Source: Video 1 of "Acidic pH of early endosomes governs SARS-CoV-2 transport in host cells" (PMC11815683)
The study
The authors change the level of NHE9, a sodium-proton exchanger of endosomes, in cultured human HEK293T cells expressing the ACE2 receptor, and study the uptake and transport of SARS-CoV-2 spike protein.

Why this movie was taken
It is the control recording, to be compared with a cell overexpressing NHE9 (Video 2). Live cells were given recombinant spike protein (receptor-binding domain) tagged with Alexa Fluor 647 on ice for 30 min, warmed to 37 °C for 5 min, washed and imaged by HILO (inclined laser sheet) microscopy. Single greyscale panel; brightness is the spike label. The authors track individual spots as endosomes carrying spike. The nucleus is not labelled in this channel. Recorded at 10 frames per second, 83 nm per pixel; the supplement says playback is 10 times the recording speed. No clock is printed, so the real time span of this clip is unsure. A white scale bar is at lower left; its length is not stated for the video.

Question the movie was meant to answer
How, if at all, do the spike-labelled spots move within a control cell?

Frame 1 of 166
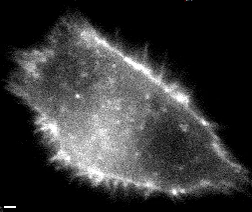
This human HEK293T cell displays the receptor ACE2 on its surface, where the spike receptor-binding domain docks; receptor and ligand can then be taken in by endocytosis and delivered to early endosomes. In other cells, such endosomes jiggle in the crowded cytoplasm, pause on actin, or are hauled along microtubules by dynein and kinesin, while proton pumps acidify their lumen. NHE9 opposes that acidification by letting protons out in exchange for cations. This control cell has no added NHE9, so it shows how spike cargo travels at the cell's ordinary NHE9 level.

Binding on ice let spike dock while uptake was largely blocked, and the brief warming released it. Much of the spike is still at the surface: it outlines the cell margin and coats fine protrusions, probably filopodia, microvilli or retraction fibres. The edge looks brightest partly because membrane there is seen side-on. The grainy haze over the cell body probably mixes surface-bound spike with vesicles too small or out of focus to resolve. A few discrete spots stand out within the outline, one compact and bright, and are candidate endosomes, though a single frame cannot exclude surface clusters. The broad dim region is probably the nucleus, which excludes cargo. Movement cannot yet be judged.

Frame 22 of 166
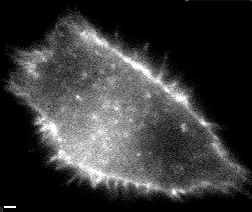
The spike-carrying spots are mostly held in place over this interval, jostling locally with no clear directed run. The compact bright spot stays within about its own width and ends slightly smeared, with a fainter partner beside it. That could be a neighbouring vesicle coming into focus, or a small change in the carrier's shape. The spot beside the dim, probably nuclear region also keeps its place, while the cluster at that region's edge rearranges from a loose ring into a more elongated group, as a few closely packed or tethered endosomes might.

Such confinement fits endosomes corralled by actin, tethered to other organelles or pausing between motor runs. Clathrin-coated pits still attached to the surface would look similar, so confinement alone does not prove internalisation. Thin protrusions along both margins shift and sharpen while the cell outline stays put, so the surface is active without the cell itself travelling. Longer tracking is needed to reveal any rare transport.

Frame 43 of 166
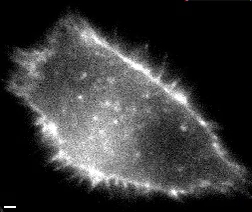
Spike carriers are still confined, and none makes a clear long run. The compact bright one shifts by less than about its own width toward its faint partner, then stays near its new position and ends rounder, with the partner barely distinct. That small step could be a brief motor tug, slack in a tether or a vesicle turning in place. Fusion is possible but cannot be shown, since overlap or a focus change would look the same.

Several spots in the central cytoplasm become more distinct without changing place. They have probably moved slightly in depth into the light sheet, though gathering more spike by fusion would also brighten them. The spot beside the probable nucleus stays visible at its site throughout, at nearly constant contrast, as an anchored vesicle or a surface pit would. The cluster at the nuclear edge again looks loop-like, so its earlier elongation was probably a passing fluctuation. It may be tethered vesicles or one larger endosome with spike on its limiting membrane.

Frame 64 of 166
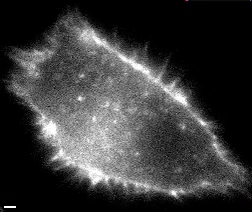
Spike carriers remain corralled rather than travelling. The compact bright carrier makes one early step of less than its own width, then stays at its new place while its outline flickers between round and lobed. A faint shoulder reappears beside it, so a completed fusion with its partner looks less likely. The carrier nearer the upper margin creeps slowly and mostly one way, away from the probable nucleus, by about 0.2 µm, less than its own width. It alternates between a compact and a drawn-out shape, as a vesicle turning on a slowly yielding tether or a small tubular endosome might.

Central spots that had become distinct dim again in place, and one partly recovers. This reversal favours movement in depth over lasting cargo gain. The nuclear-edge cluster loses its loop for a lopsided group, another passing rearrangement.

A thin protrusion on the margin near the probable nucleus becomes longer and sharper early and persists, probably a filopodium extending or tilting into the light sheet. On the opposite margin, flanking the cytoplasm away from the nucleus, streaky spike signal fills in toward a dense patch. Membrane may be folding or receptor gathering there; the label alone cannot say which.

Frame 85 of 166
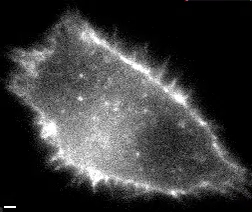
One spike carrier leaves its site while the others stay corralled. A small carrier just inside the upper margin, on the nuclear side of the two brightest ones, had kept its place. Partway through it closes on a fainter neighbour and joins it over about ten frames, covering roughly 0.75 µm, more than twice a spot width. Signal between the two during the approach favours real movement and perhaps fusion, though one spot dimming as the other brightens would look similar. A motor pull is plausible, but rapid moves of about 0.5 µm still occur without microtubules in HeLaM cells (PMC3167862).

The compact bright carrier ends essentially where it began, its faint shoulder coming and going. The carrier nearer the upper margin shifts by less than half its width and ends rounder, as local wobble around an anchor would give.

Central carriers change mainly in visibility: one fades into the haze, another dims in place, and a neighbouring blur sharpens into small spots. The one that faded may have moved in depth or dispersed. The carrier beside the probable nucleus stays visible at one site, and the nuclear-edge cluster becomes more diffuse. The long protrusion ends fainter, so it has probably tilted away or partly retracted.

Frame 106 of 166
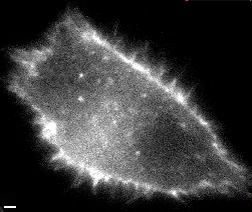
Most spike carriers again show local confinement rather than directed transport. The compact bright carrier keeps its place while its shoulder comes and goes. The one nearer the upper margin becomes brighter and more compact partway through, then stays so without travelling, probably having settled deeper into the light sheet; a gain of spike by fusion cannot be excluded. The newly joined carrier just inside that margin stays single, holds its place and also brightens, as a completed fusion or a better focused vesicle would.

In the central cytoplasm, the distinct spots blur into a faint, changing group, while a small carrier that had dimmed sharpens again at its former site on the nuclear side of the haze. No lateral path leads to it, so it more likely rose back into view than arrived by a run. The carrier beside the probable nucleus stays visible at its site, which supports anchoring. The nuclear-edge cluster ends more elongated, while a loose group on the far side of the nucleus grows more distinct, again without an incoming path.

The long protrusion near the probable nucleus has become hard to distinguish, and a thin one farther along that margin sharpens, consistent with filopodia tilting or remodelling along a nearly stationary edge.

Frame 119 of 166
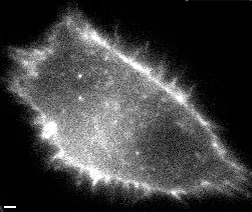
Spike carriers remain corralled, with no directed run. The compact bright carrier loses its shoulder and becomes smaller and rounder, while the one nearer the upper margin stays compact. Both end displaced by less than about a spot width, with the gap between them slightly narrower. The margin and the carrier beside the probable nucleus do not follow, so this is more likely local jostling of the cytoplasm or slack in tethers than drift of the whole cell.

The carrier beside the nucleus stays visible at its site throughout, as an anchored vesicle or a surface pit would. In the central cytoplasm, the small carrier that had lately returned fades in place, while neighbouring spots briefly sharpen and then blur. Coming and going at one site fits passage in depth, though bleaching could contribute. The nuclear-edge cluster ends fainter, while the group on the far side of the nucleus persists. Spike still lines the nearly stationary margin, so much of the ligand has probably yet to be internalised.

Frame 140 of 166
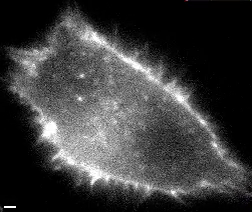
The control cell still holds its spike carriers in place, and none makes a sustained run. The carrier nearer the upper margin takes one early step of about half its width, then stays there, alternating between round and drawn-out before ending with a fainter lobe beside it. Stepping once and stopping fits slack in a tether or a brief motor tug; the lobe could be a turning tubular endosome or a neighbouring vesicle. The compact bright carrier stays put, its shoulder again coming and going.

The carrier beside the probable nucleus dims early, partly recovers at the same site, then fades until it is barely detectable. Fading without a sideways path favours movement out of the light sheet, but bleaching or cargo dispersal is hard to exclude. A second carrier, at the nuclear border toward the upper margin, drops close to background for about fifteen frames and returns at its place. That is the clearest sign here of an anchored vesicle moving in depth. The group on the far side of the nucleus shrinks to one spot and is lost.

Between the upper margin and the central cytoplasm, a row of faint spots begins to link into a beaded strand, with the recently joined carrier at its margin end. A tubular endosome or a fold of spike-coated surface could look like this.

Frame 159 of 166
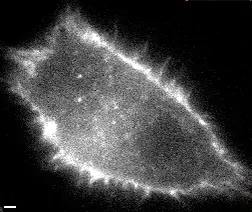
The control cell's spike carriers remain tethered or caged to the end of this interval, none making a directed run. The carrier nearer the upper margin stays put until a late sideways step of less than its own width, about 0.2 µm, while its faint side lobe comes and goes. That suits slack in a tether or a brief motor tug. The compact bright carrier barely moves.

Two small central carriers blur into the haze midway, then sharpen near their former sites, one only briefly, so neither had clearly been carried away. Thin protrusions on the upper margin, probably filopodia, also end longer and crisper. Because these separate structures sharpen together, a shared focus change may contribute, so changes in visibility cannot safely be read as single vesicles bobbing or single filopodia tilting.

The beaded strand between the upper margin and the central cytoplasm persists, its spots now almost joined. No clear recovery is seen for the carrier beside the probable nucleus, leaving depth change, dispersal and bleaching unresolved. Spike still lines the nearly stationary margin, consistent with a large pool not yet internalised.

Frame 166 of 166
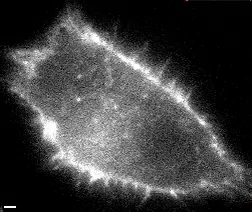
The control cell ends the recording with its spike carriers still confined and no sustained run, as expected for vesicles caged by actin, tethered or paused between motor runs. The compact bright carrier keeps its place and finishes rounder. The one nearer the upper margin also stays put but dims in the last frames, probably a brief depth change. A central carrier blurs midway, looks drawn out on returning near its site, then compacts again. Its neighbour reappears only faintly before being lost in the haze.

The strand between the upper margin and the central cytoplasm becomes clearer and continuous, about 2.5 µm long. It could be a tubular endosome or a spike-coated fold of surface membrane; no carrier is seen to move along it.

Within this clip, then, carriers at ordinary NHE9 levels mostly jostle locally, apart from one short move that ended in an apparent merger. The uncertain time span leaves rare or slower transport possible, and linking confinement to endosomal pH requires comparison with the NHE9-overexpressing cell.

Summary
This control HEK293T cell binds spike through ACE2 and can take it into endosomes, which elsewhere mostly move short distances with occasional long, fast runs (PMC3167862). Spike lines the cell margin and its thin protrusions in every frame, so much of it has probably not been internalised. The few discrete carriers are candidate endosomes, though surface pits or clusters would look alike.

The compact bright carrier moves about 0.4 µm between frames 15 and 29, toward a faint partner, then jostles in place. Its neighbour creeps about 0.3 µm between frames 43 and 78 and brightens by 106. Both finish 0.3–0.4 µm from their start, about one spot width. The carrier beside the probable nucleus stays visible at one site until about frame 122, then fades and is barely detectable from about 140. The nuclear-edge cluster is loop-like at frames 1 and 43, elongated and fainter at 106, and barely detectable by 140. If each movie frame is one camera frame, the clip covers about 17 seconds; it may be longer.

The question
The spike carriers move mostly locally: they jostle, take steps of about a spot width or less, change shape, and drop in and out of view. One exception is a small carrier just inside the upper margin. It stays put until about frame 76, then crosses roughly 0.75 µm and joins a neighbour by about frame 86. No carrier makes a clear run longer than a micrometre. In the paper's other recording the same tracking finds moves of about 2 µm, so such runs would have been detectable in distinct carriers.

The movie answers partly. Central carriers blur and reappear, so a short run could be missed among them. The label bleaches while the display is brightened to compensate, and focus may change, so disappearances are ambiguous. Nothing separates actin caging, tethering and motor pausing, or proves internalisation. The file labels also leave some doubt about which condition each recording shows; this one is taken as the control from its description. The role of NHE9 and endosomal pH needs the paired cell and tracks from many cells.

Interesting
1. Spike label concentrates at one margin site, flanking the cytoplasm away from the probable nucleus. It is streaky at frame 1, fills in from about frame 30 and is a dense patch by 106 that persists to 166, while the upper margin stays steady. The cell may be gathering ACE2 there, or folding membrane into a ruffle. The brightening is clear, its cause uncertain. A general membrane dye and labelled actin would separate these.

2. The cell corner farthest from the probable nucleus appears to remodel: one point reaches about 0.2 µm farther out by 106 and about 0.4 µm by the end, while the neighbouring lobe hardly moves. It may be local actin-driven protrusion; confidence is low to moderate, since focus and display brightness also change. Labelled actin with volume imaging would test it.

3. The carrier that joins its neighbour near frame 80 holds its new place, and a faint strand later forms with its margin end there. A row of spots links up from about frame 120 and is continuous, about 2.5 µm long, by 166. The pair may have fused and drawn out a tubular recycling endosome, or the strand may be a surface fold that happens to pass there. Confidence is moderate for the move and low for the tubule. Co-imaging Rab11 or SNX1, and an acid wash to strip surface spike, would distinguish them.

